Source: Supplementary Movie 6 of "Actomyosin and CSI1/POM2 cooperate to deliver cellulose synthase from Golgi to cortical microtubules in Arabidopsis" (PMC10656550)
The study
The authors use live-cell imaging, mutants and drugs in Arabidopsis seedlings to study how cellulose synthase (CesA) leaves the Golgi, and how Golgi relate to small CesA-containing compartments (SmaCCs/MASCs) at the cell cortex.

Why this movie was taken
Most of their imaging uses epidermal cells of dark-grown hypocotyls; this movie examines another growth condition, carbon limitation (sucrose-free medium, 4 h day/20 h dark, 7 days). Green is GFP-STL2, a STELLO protein; magenta is tdTomato-CesA6, a cellulose synthase subunit; overlap looks pale or white. The paper identifies ring-shaped GFP-STL2 compartments as Golgi. One merged panel, 14 frames, printed clock 0 to 65 s, about 5 s apart. Scale bar 2 µm. Yellow pointers were added by the authors. The exact cell type is not stated, and the movie legend cites a different supplementary figure panel from the main text.

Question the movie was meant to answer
Under carbon limitation, how do the shape, position and number of the labelled structures change over about a minute, and how are the two labels distributed among them?

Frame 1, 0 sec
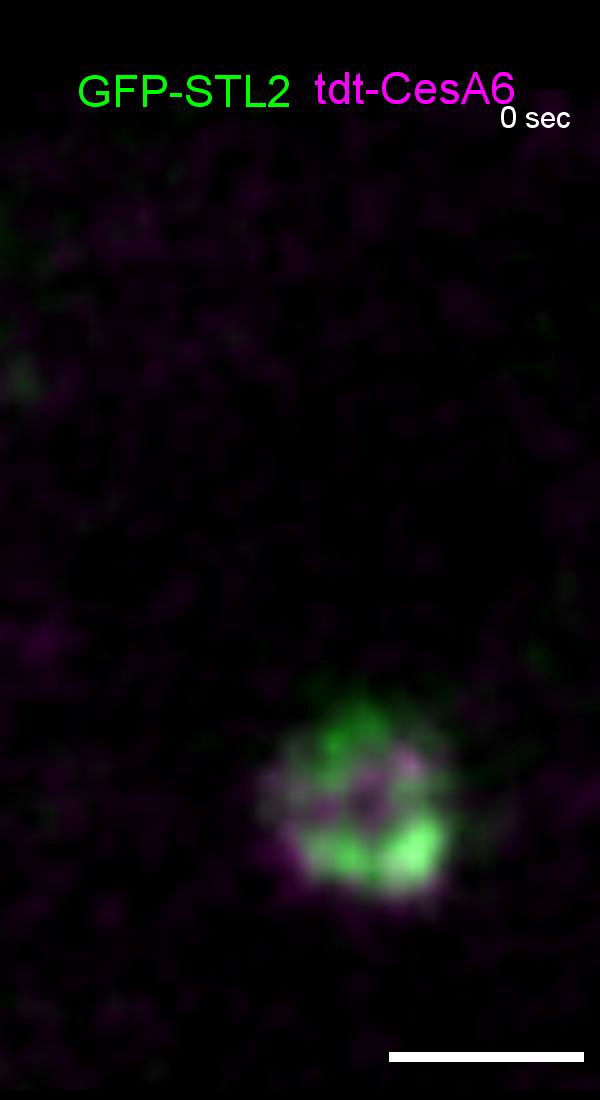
The cell assembles its cellulose-making machinery in the Golgi, and here one Golgi body sits alone near the cortex, apparently intact. Plant Golgi are separate, mobile stacks of cisternae. From other work, STELLO proteins reside in these stacks, bind cellulose synthases and help them assemble into complexes, which normally leave through the trans-Golgi network for the plasma membrane. Small CesA compartments (SmaCCs/MASCs) also lie at the cortex and become more abundant when cellulose synthesis is stressed; how they arise from or relate to the Golgi is what the study asks. Seven days without sucrose and with only 4 h of light limits the sugar supply, so this movie can test how Golgi shape, number and cargo behave when carbon is scarce.

At the start, GFP-STL2 marks a ring nearly 2 µm across with a dim centre, probably a stack seen face-on. STL2 is uneven around the rim, concentrated in one sector. tdTomato-CesA6 is weaker; it overlaps STL2 in places but also shows at the outer edge and inside the ring, hinting that the two proteins occupy partly different membrane domains, though movement between channel exposures could contribute. No distinct CesA6-only compartment stands out from the background, and a faint STL2 patch at the field edge cannot be identified.

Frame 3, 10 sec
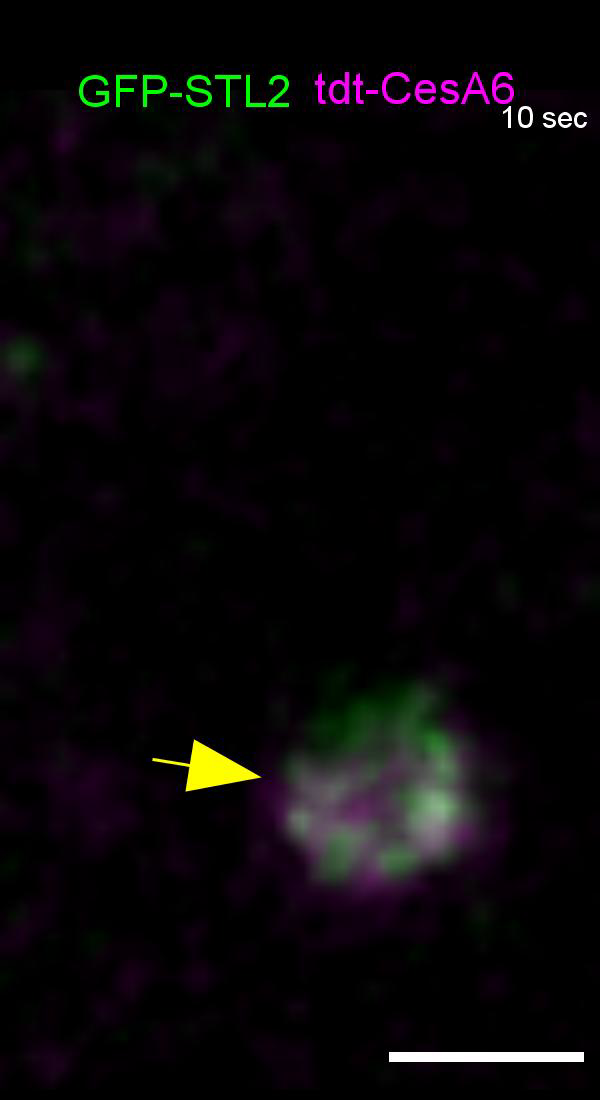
The Golgi body holds together and barely travels, shifting only a few tenths of a micrometre in 10 s. In other plant cells, actin-myosin transport can carry Golgi micrometres per second, so this one is probably paused or tethered near the cortex.

Its internal pattern does change: the STL2-rich sector has dimmed by 5 s, and the rim then looks like several smaller patches, many overlapping CesA6. This is too fast for STL2 to be made or degraded; the stack has more likely tilted, rotated or shifted in focus, although membrane remodelling is possible. One side stays rich in STL2 and poor in CesA6, while CesA6 persists inside the ring, modestly supporting partly separate domains.

The flank marked by the authors has no clear gap or bud, so the count remains one. A CesA6-only body appears at the field edge at 5 s and is gone by 10 s, too briefly to identify or link to this Golgi.

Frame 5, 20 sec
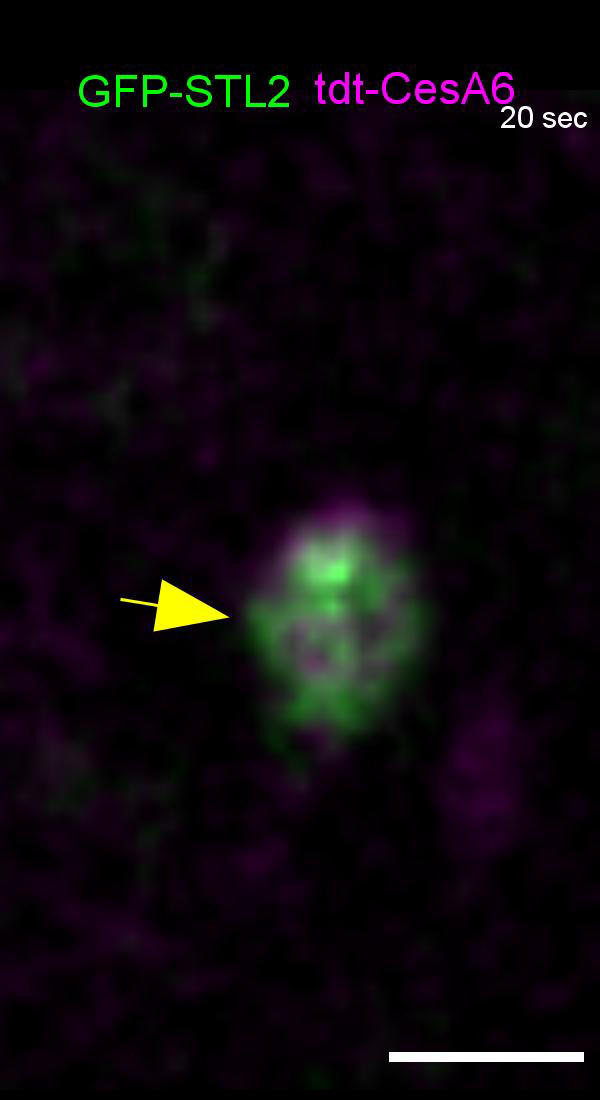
The Golgi body leaves its resting place: it holds position until 15 s, then travels about 1.6 µm by 20 s, an average of at least 0.3 µm/s. It was therefore paused or only loosely tethered. Stop-and-go transport on actin by myosin is the likely cause, though cytoplasmic flow could also carry it.

At 15 s the ring is more open, with a weak stretch of rim near the marked flank, but by 20 s the Golgi is compact and slightly elongated. STL2 is strong again at its leading end, which favours changing orientation or focus over protein loss. No separate STL2-positive body has split off.

CesA6 forms small spots inside and just outside the rim at 15 s, then caps the leading edge. That cap may mark a distinct domain, but motion between exposures could shift the labels. A faint CesA6-only haze lies beside the vacated site; it could be material left behind or a separate, out-of-focus compartment.

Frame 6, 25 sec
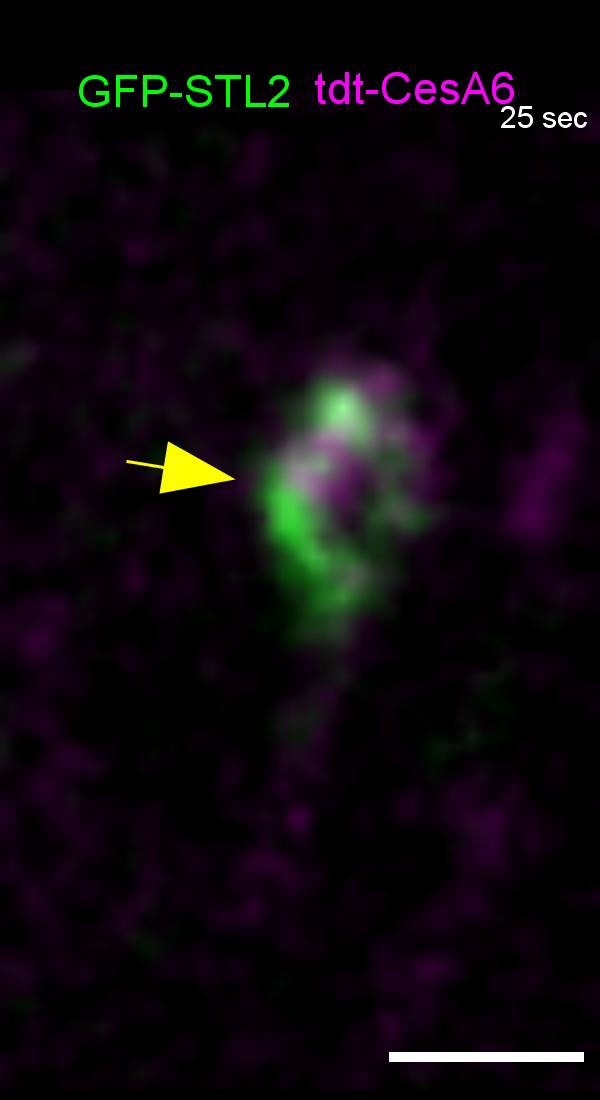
The Golgi body keeps travelling and begins to draw a membrane tail out behind it. The ring covers about 1.3 µm in 5 s (roughly 0.26 µm/s) along the same path, which favours sustained transport over random jiggling, probably by myosin on actin, though streaming could still contribute. From its trailing end a thin, weak streak of CesA6, with a fainter patch of STL2 on the same line, runs back for about 1.5 to 2 µm and ends over the place where the stack rested until 15 s. The simplest reading is that a piece of its rim stayed stuck there, probably at the cortex or on the cytoskeleton, while the stack moved on. The streak is only modestly above background, so a chance overlap is possible.

The stack also opens and lengthens along its path, from about 2.4 to nearly 3 µm, as pulling from behind might do, although tilt or movement during exposure could look similar. STL2 concentrates in a leading knob and a crescent along the marked flank; the stretch between them is poorer in STL2 but rich in CesA6, so the rim is uneven there rather than clearly broken, and the count remains one. CesA6 also lines the inner edge and opposite flank, hinting at partly separate domains.

A CesA6-only streak appears a micrometre or so to the side; whether it is the earlier haze on the move or another compartment cannot be told.

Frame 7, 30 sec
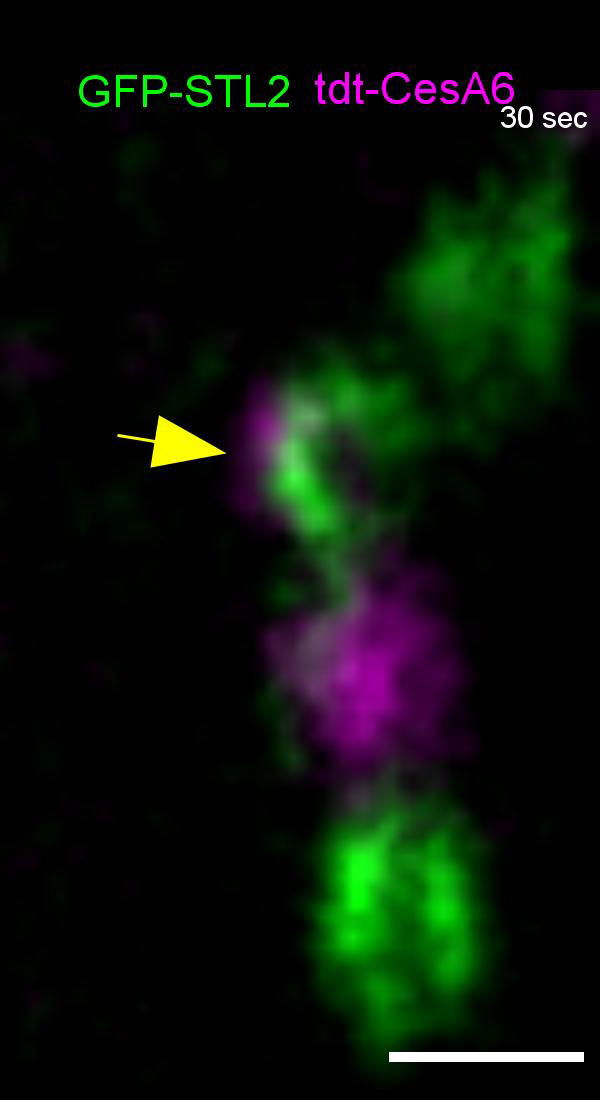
The marked Golgi body slows almost to a stop (about 0.3 µm in 5 s), and its tail is now plain in STL2. The tail leaves the ring's trailing end, passes along or over a neighbouring body and thins to a tip about 2 µm from the ring, close to where the faint streak lay at 25 s. A tail whose far part stays near the old resting place while the stack has moved on fits membrane held at one end and stretched by the Golgi's own travel. What holds it is not labelled here.

The stack is suddenly in company. Two large STL2-rich bodies, one a ring about 2.8 µm long, and a CesA6-rich body about 2 µm wide appear within 5 s. They hold far more signal than the lone stack did, so it cannot simply have divided into them; they were more likely carried in by myosin or streaming, or rose into focus. Their near-complete separation of labels needs care: if the channels were exposed in turn, one fast Golgi could show its CesA6 about 2.5 µm from its own STL2. A true CesA6 compartment remains possible. That body hides any CesA6 in the marked tail.

The marked stack looks shorter, its STL2 a crescent with CesA6 capping the outer, marked flank about 0.3 µm away. This could be a separate membrane domain, but a sideways step between exposures would look the same.

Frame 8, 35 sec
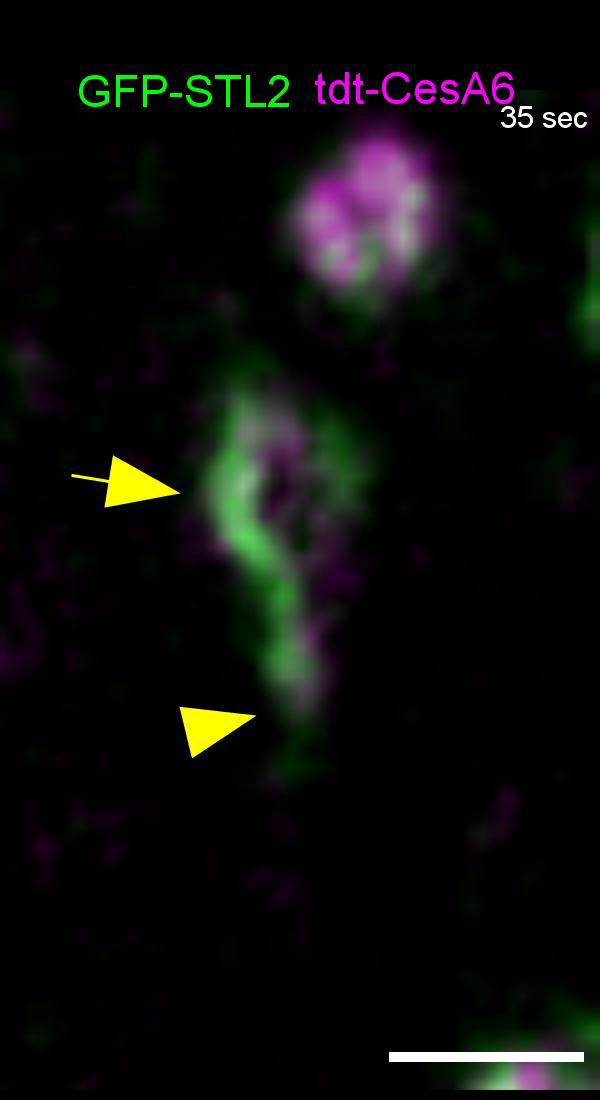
The marked Golgi body stays attached to its tail, which is now a strong, continuous band of STL2. It runs from the marked flank for roughly 1.5 µm, with CesA6 along one side of its end, where the authors add a second pointer, and a dimmer wisp of STL2 continues for about half a micrometre. The tip lies about where it did at 30 s, while the ring slips about 0.7 µm, mostly sideways toward the marked flank. Membrane pulled out during the earlier run and still held at its far end, probably at the cortex or on the cytoskeleton, explains this better than a tail newly pushed out of a resting stack. The tail is brighter than at 30 s, so more Golgi membrane may have flowed into it, although it may simply lie better in focus. Nothing has separated.

The ring's sideways step has the same direction as the offset of CesA6 from STL2 at 30 s, and the two labels now coincide along that flank. Motion between exposures therefore explains that offset at least as well as separate domains.

The large single-label bodies have gone within 5 s, and a Golgi-like body nearby carries both proteins. This favours fast-moving Golgi imaged in offset exposures over a true CesA6-only compartment at 30 s.

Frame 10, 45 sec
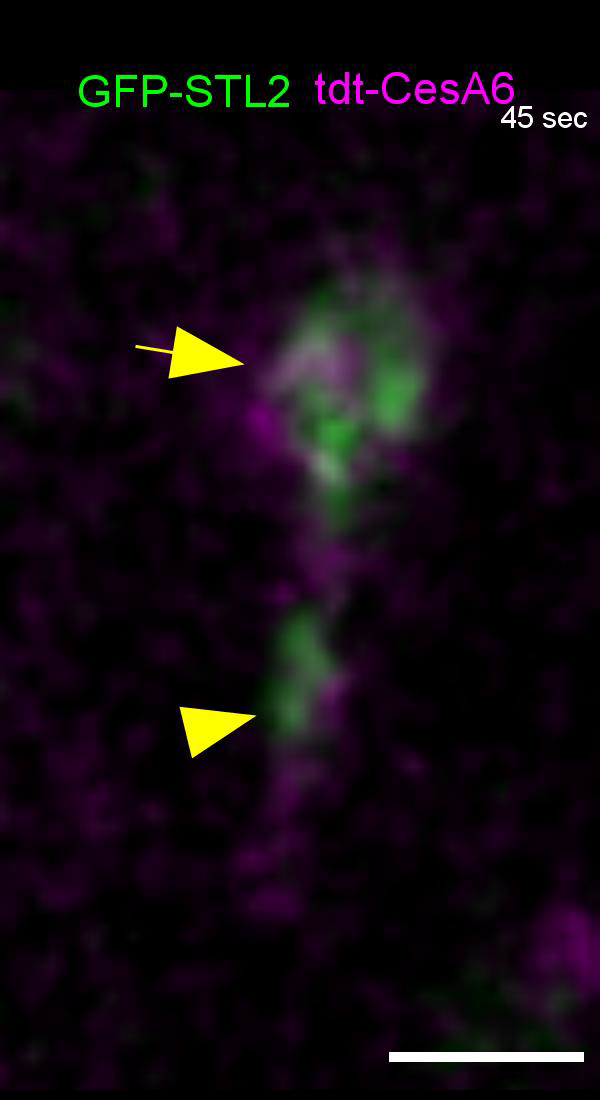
The marked Golgi body pulls away and stretches its tail until the middle is nearly drained, but the two are still joined. At 40 s the ring has hardly moved, while the tail is thinner and dimmer in STL2. By 45 s the ring has moved at least 1.5 µm away, whereas an STL2-positive swelling roughly 1.4 µm long, edged with CesA6, stays where the tail's outer part was. The likely reading is that the tail is held at the cortex or on the cytoskeleton while myosin or streaming pulls the stack off, stretching the membrane between them.

STL2 drops steeply over about 0.8 µm between ring and swelling, but a dim trace remains there and CesA6 runs clearly through it. A thin tubule carrying both proteins most likely still connects them, so fission has not yet happened.

At both times CesA6 also continues up to about a micrometre beyond the STL2-rich part, in line with the tail and above background. The held end may therefore be a very thin tubule in which CesA6 is easier to detect, or a domain relatively rich in it.

The CesA6-rich neighbour is gone by 45 s. The remaining ring is STL2-rich and in line with the tail, which matches the marked stack, although 5 s gaps leave some doubt about its identity. Golgi-derived membrane is thus carrying both proteins out from the main stack.

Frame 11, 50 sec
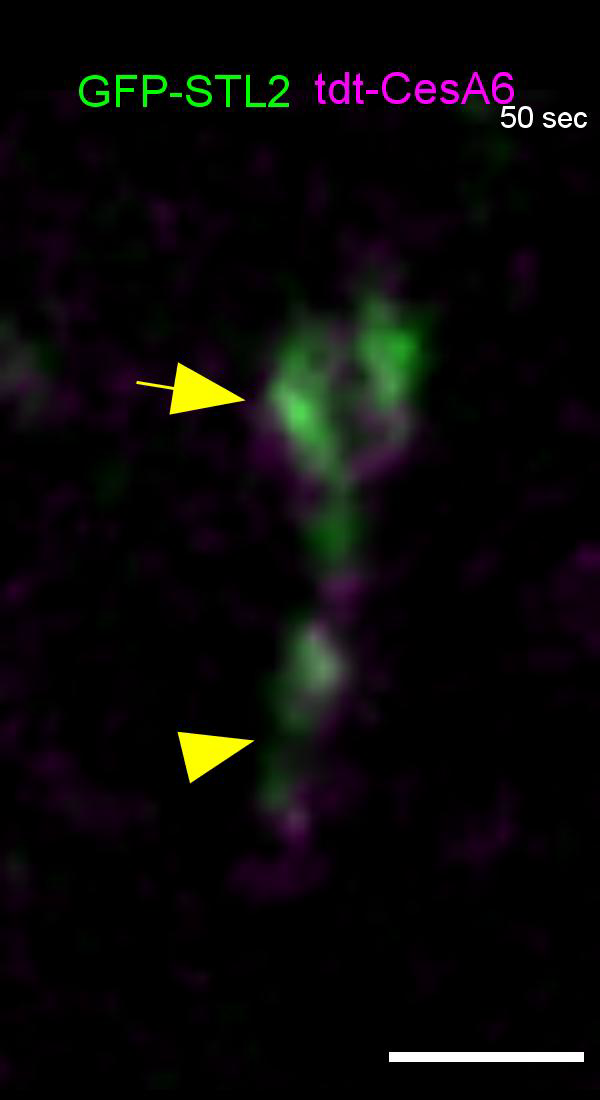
The Golgi body stays lined up with its fragment, and the membrane between them looks drawn out rather than cleanly cut. The ring stops retreating and slips back about 0.3 µm, tapering into a narrow STL2 stalk that points at the fragment. The STL2 gap shrinks from about 0.8 to 0.5 µm, with a small CesA6 spot inside it. A thin tubule under tension would explain the shared axis and the tapered stalk, but a severed piece lying close by would look similar.

The fragment persists, so it is less likely to be a passing overlap. It lengthens from about 1.4 to 2 µm: both proteins overlap at the end nearest the Golgi, while the far end is thin and dim in STL2 with CesA6 at and beyond its tip. Its outer part is probably still held at the cortex or on the cytoskeleton.

STL2 now fills two arms of the ring, while CesA6 lines an STL2-poor stretch near the stalk. The rim is patchy and more open, but the ring has not divided into two Golgi.

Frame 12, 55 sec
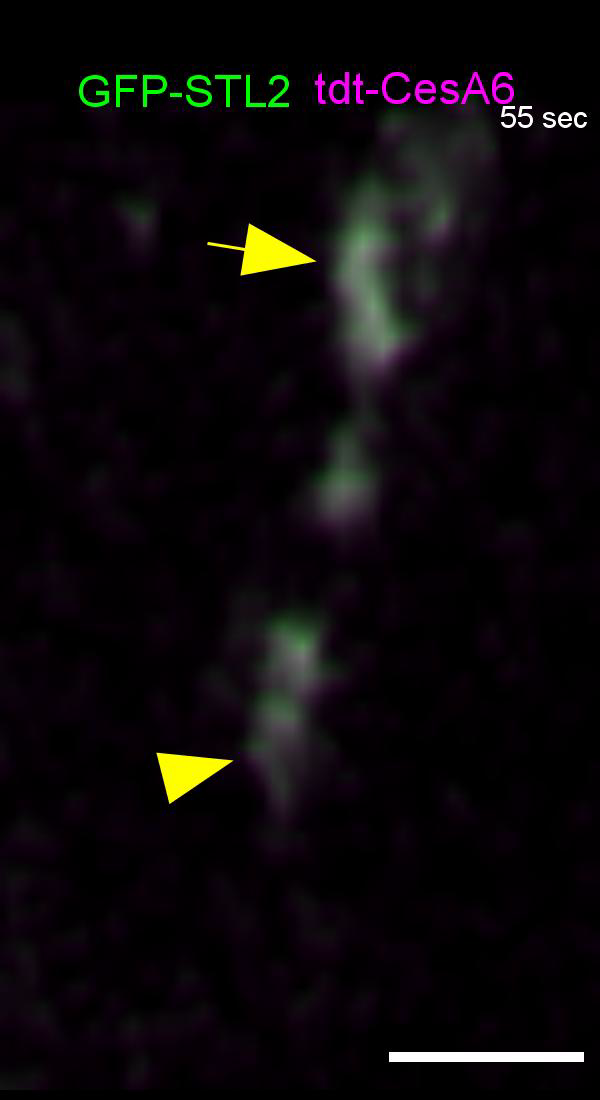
The Golgi body pulls away again, and the membrane behind it thins into a string of beads. The ring advances about 1.6 µm (roughly 0.3 µm/s), whereas the outer fragment hardly moves, strengthening the idea that the fragment is held at the cortex or on the cytoskeleton. The former stalk follows by only about 0.5 µm and is now a separate-looking swelling about 1 µm long, joined to the ring by a faint neck. Its gap to the fragment widens from about 0.5 to 1 µm with no clear signal across it, unlike the bridged gap at 45 and 50 s, so this link has probably broken or become too thin to detect. Tension can make membrane tubes bead, though the swelling could be a passing compartment.

The shapes and positions can be read here, but not the protein distribution. The two channels carry essentially the same picture, displaced by about 0.1 µm and matching even in the background speckle, which two independent labels would not do. The pale overlap in ring, swelling and fragment is therefore no evidence that STL2 and CesA6 have come together, and it neither weakens nor supports the case for separate domains.

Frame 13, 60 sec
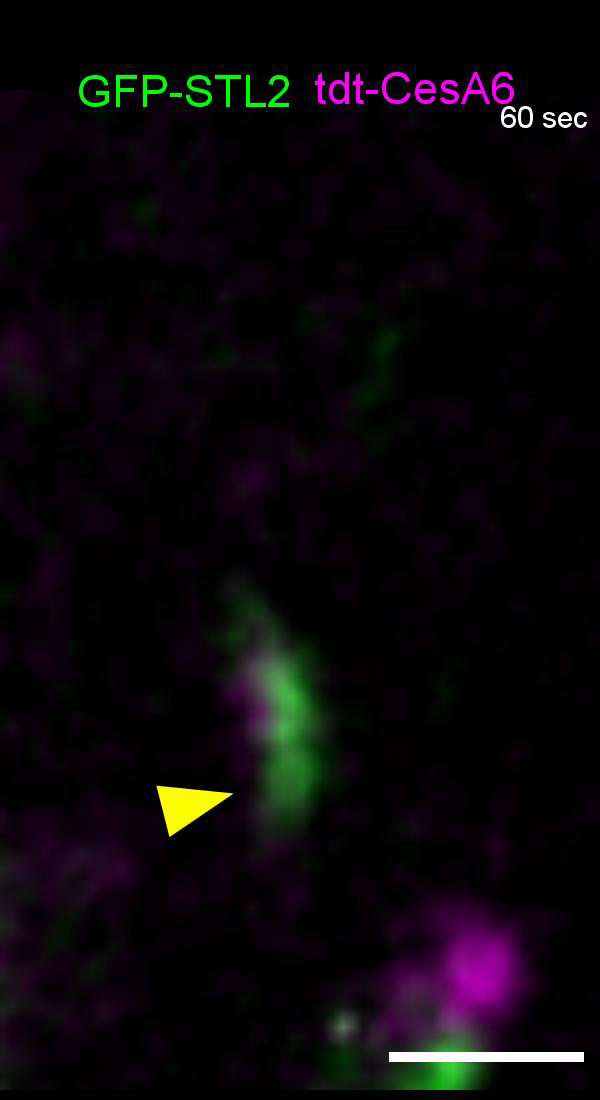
The Golgi body has left and its fragment stays behind alone, the strongest evidence so far that the two have separated. The ring and the swelling behind it vanish within 5 s, leaving only a faint STL2 wisp near the ring's former trailing end, and neither label rises above background between there and the fragment. Leaving the field would need roughly 0.5 µm/s or more, plausible for myosin-driven Golgi, but the stack may instead have sunk out of focus, so a very thin tubule cannot be excluded.

The fragment stays within about 0.3 µm of its earlier position, probably still held at the cortex or on the cytoskeleton. It lengthens from about 2.1 to 2.7 µm and holds about twice the STL2 signal it had at 50 s, too fast for new synthesis; refocusing, reorientation or fusion with the lost swelling could explain it. The two labels can be told apart again: CesA6 lies mainly along one flank near the formerly Golgi-facing end, about 0.15 µm from the STL2. So small an offset in a slowly moving body modestly favours separate domains, though channel misalignment of that size is possible.

A CesA6-rich body and an STL2-rich one arrive together at the field edge, possibly one fast Golgi caught in offset exposures.

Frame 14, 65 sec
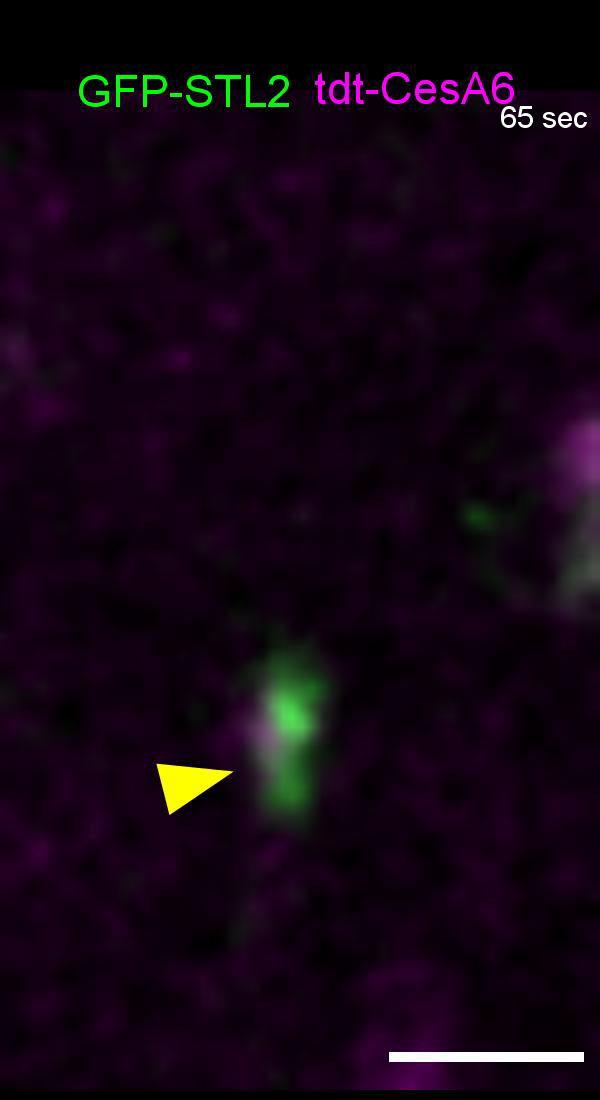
The fragment stays put without its parent Golgi body and becomes more compact, as a membrane might when released from a pull. It shortens from about 2.7 to 1.9 µm, almost entirely by losing the thin tip that faced the departed stack, while its far end stays within about 0.1 µm. That asymmetry fits recoil of a broken tether toward a held end, though tilt or defocus of the tip could look similar.

STL2 gathers into a bright knob near the Golgi-facing end, with a dimmer lobe beyond. CesA6 is weaker but clearly present on the same flank beside the knob, so its small offset persists in a nearly stationary body, modestly favouring separate domains.

The bodies seen at 60 s are gone, and another carrying both labels enters elsewhere, again showing rapid organelle traffic.

What remains is a small, immobile compartment carrying a cellulose synthase and STL2 and apparently torn from a Golgi. That makes it a good candidate for a SmaCC/MASC made directly from Golgi membrane, still larger than the compact dot left after the same sequence in the authors' first tail-stretching movie. No microtubules or plasma membrane are labelled here, so neither its anchor nor later delivery of CesA can be seen. Without a sucrose-fed comparison in this movie, it cannot show that carbon limitation caused the event.

